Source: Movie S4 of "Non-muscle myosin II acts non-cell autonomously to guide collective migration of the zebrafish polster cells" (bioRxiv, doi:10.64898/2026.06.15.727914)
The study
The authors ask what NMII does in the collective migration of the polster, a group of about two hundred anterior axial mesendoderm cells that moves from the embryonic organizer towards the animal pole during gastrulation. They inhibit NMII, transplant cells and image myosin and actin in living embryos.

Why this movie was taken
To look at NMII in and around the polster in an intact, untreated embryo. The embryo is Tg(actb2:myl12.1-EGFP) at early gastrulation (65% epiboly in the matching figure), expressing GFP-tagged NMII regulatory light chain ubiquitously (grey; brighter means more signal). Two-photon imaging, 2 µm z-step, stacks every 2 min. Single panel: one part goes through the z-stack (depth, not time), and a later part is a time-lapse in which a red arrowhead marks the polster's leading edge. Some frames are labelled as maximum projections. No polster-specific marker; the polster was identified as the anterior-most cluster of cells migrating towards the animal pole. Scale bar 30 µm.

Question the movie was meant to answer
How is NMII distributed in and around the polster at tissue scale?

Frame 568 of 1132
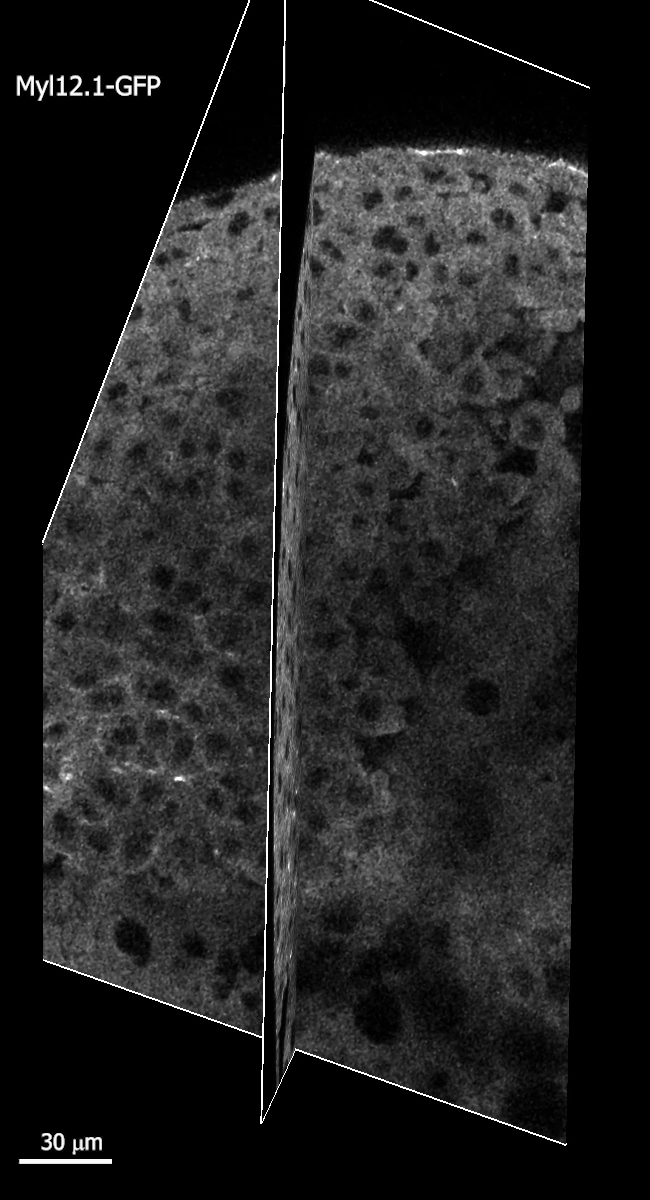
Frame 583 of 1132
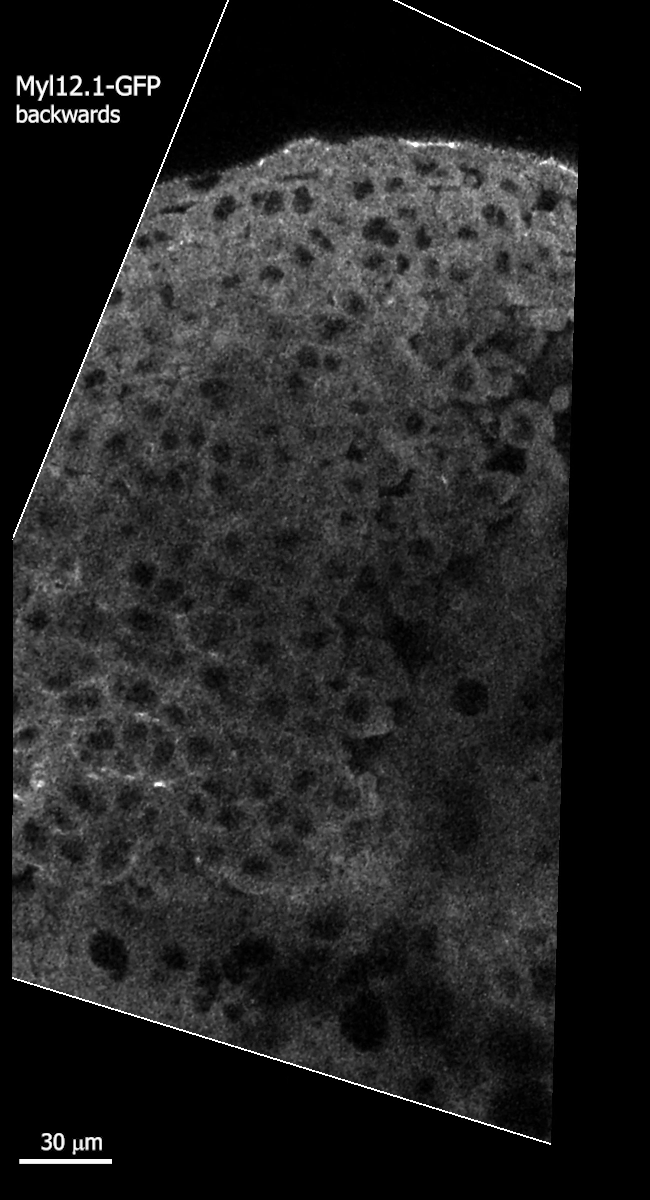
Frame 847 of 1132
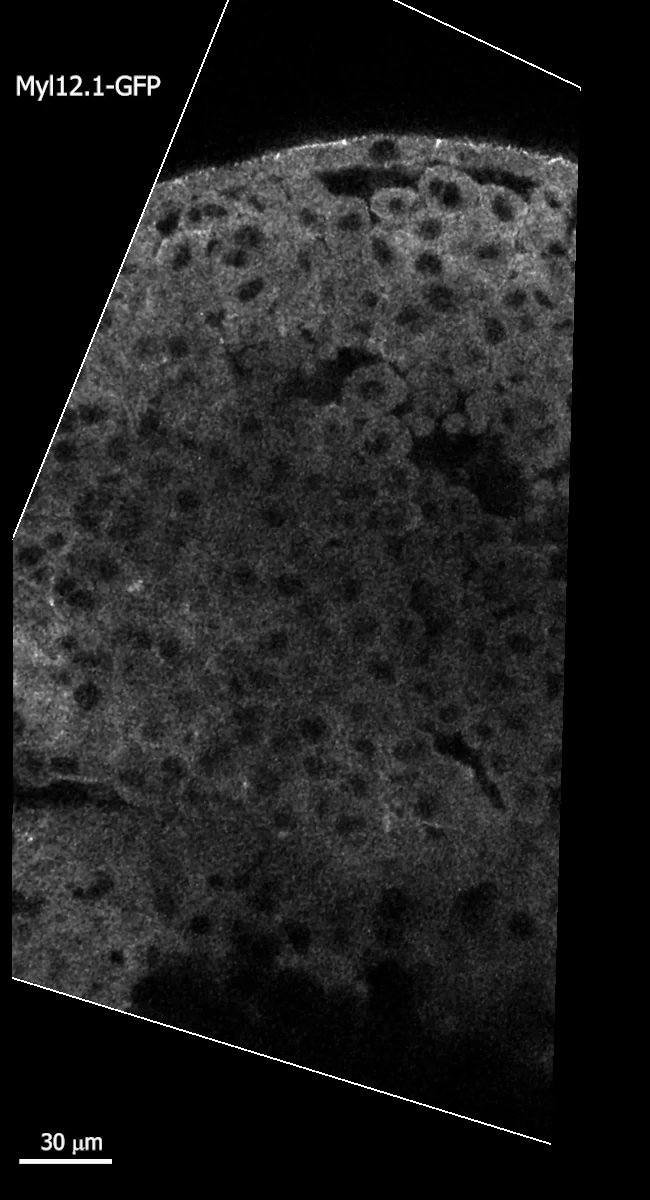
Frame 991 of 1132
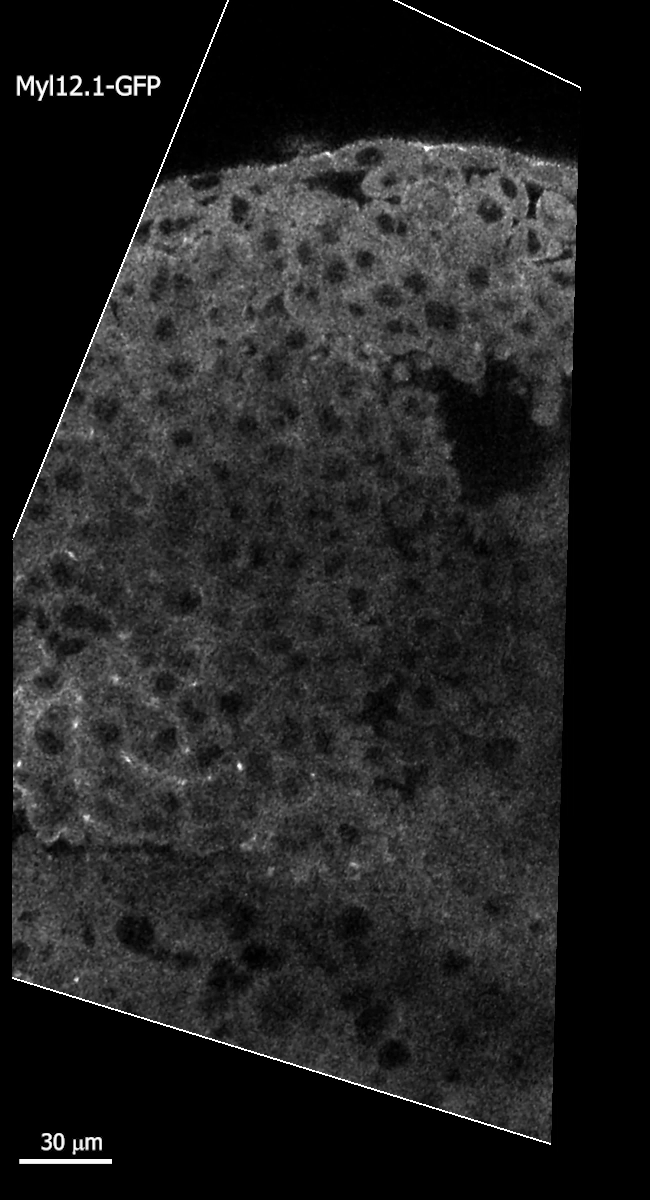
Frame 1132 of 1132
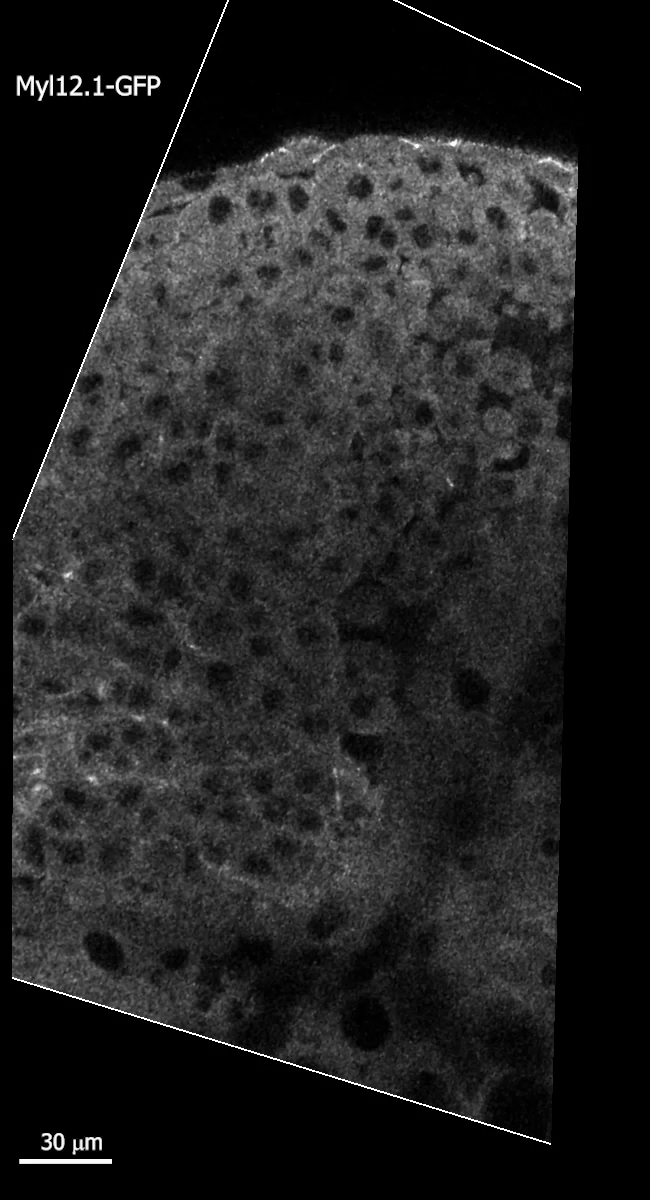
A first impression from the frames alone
The polster slides past neighbours moving the opposite way without a visible myosin cable at the border. Forward in time, outlined cells move animalward at about 2 µm per stack while the lateral margin moves vegetally at about 1.6 µm per stack, yet no continuous Myl12.1-GFP line marks the border. In other embryos, tissue boundaries often carry actomyosin cables. The inference is that shear here may be accommodated by low adhesion, fluid clefts or cell turnover rather than a contractile fence. Signal falls with depth, so a weak cable could be missed.

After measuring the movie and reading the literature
Polster and neighbours move oppositely, without a myosin cable
In one embryo the migrating polster and the tissue around and above it move in opposite directions, graded over several cells rather than along a sharp sliding edge, and no myosin cable stands out at the border, which the authors already report.

Tests that did not help come first. The depth test went against my preferred geometry, no tissue marker exists here, and no second embryo could be tested.

The first reader saw the polster move animalward, its left flank move vegetally and no myosin line between, and proposed shear taken up by low adhesion, clefts or turnover.

The opposed motion is real: flank vegetal and core animalward in 19 of 19 intervals. The 'backwards' segment is the same sequence reversed, so this is one 38-minute record of one embryo.

A sharp sliding edge is not seen. Velocity changes over a median 64 µm in plane, against 10 µm for a simulated slip.

No cable is detected on the motion-defined border: excess -0.009 ± 0.009, positive in 8 of 19 stacks, while an injected 20% line was found in 17 of 19. The authors' left dashed outline does lie on a strip 6-7% brighter in the first stack (z about 2-2.5), not on the right or clearly on top. A weak or patchy structure remains possible.

Opposed motion also exists along depth. In the orthogonal face superficial tissue moved vegetally in 18 of 18 intervals and the deepest band animalward in 15 of 18; split by rows, 8 to 17 of 18. Myosin excess there is small and below a 10% injected line. A flat plane through a curved embryo meets shallower tissue to the left, so the left border could be the mesendoderm-ectoderm interface cut obliquely. But lateral position predicts direction slightly better than my depth proxy (AUC 0.998 against 0.963, n=298), and the border is not at constant depth. I hold the oblique-interface reading at about 55% and graded shear within the layer at about 30%. Tissue identity is inferred.

Low adhesion, turnover and tension were not measured here, so the proposed mechanism is untested; its sharp-slip premise is not supported.

The preprint states the absence of a cable in Results, Discussion and the Movie S4 legend and illustrates it in Fig 5A and 5B. Fig S2 does not address the border. The nearest opened paper on the motion, PMC12227548, describes mesendoderm moving under neuroectoderm with adhesion-dependent drag. What is left is a detection limit and a gradient width in one embryo. Interest is low.

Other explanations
1. Graded shear within the mesendoderm layer, with lateral mesendoderm moving differently: about 30%, possibly in addition. For: x predicts direction slightly better than depth. Against: nothing decisive; needs a layer marker.
2. Sharp lateral slip with low adhesion, clefts or turnover (first reader): about 8%. For: opposed motion in one plane. Against: gradient several times wider than a simulated slip; clefts seen are on the animal and right sides, not along the left border. Adhesion and turnover were not measured.
3. Weak or patchy cable: a separate question from the motion; cannot be excluded below about 10-20% of local signal. The left dashed line is +6% in one stack.
4. Drift: cannot produce opposite signs in the same plane, but shifts absolute speeds.
5. Playback direction: excluded for 745-1132.
Other or mixed: about 7%.

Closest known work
For the absent cable: the source preprint itself.
For the motion, nearest opened: PMC12227548 (passages; Inman et al. 2025). Same: mesendoderm moves under neuroectoderm with relative motion, stick-slip-like contact exchange at the front, longer adhesion at the rear and E-cadherin-dependent drag; P-myosin low in neuroectoderm and higher in axial mesendoderm. Differs: opposing flows there are described within the neuroectoderm, at later stages, and no cable around the polster is tested in the passages read.
PMC5537356 (opened, passages; Xenopus): ectoderm-mesoderm sorting by high interfacial tension, ephrin-Eph; other species.
Not opened: PMC3046958 (search result; ephrin-driven detachment in Xenopus); PMC5635970 (Smutny 2017, not in the open collection; known by title only).
Left as new: only numerical limits on a cable and the in-plane gradient width, in one embryo.

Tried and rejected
Depth-versus-x test of the oblique-cut idea came out against it. My earlier hand estimate of depths from an assumed 350 µm radius is dropped as support: not calibrated. Dashed-outline z 3.9 rejected because the averaged frames included the fading-in drawn line; clean frames give about 2-2.5 on the left only. First border profile, 0.0004 with SD 0.034 and 10 of 19 positive, was repeated with finer windows and injected lines. Movie S1 motion inconclusive.

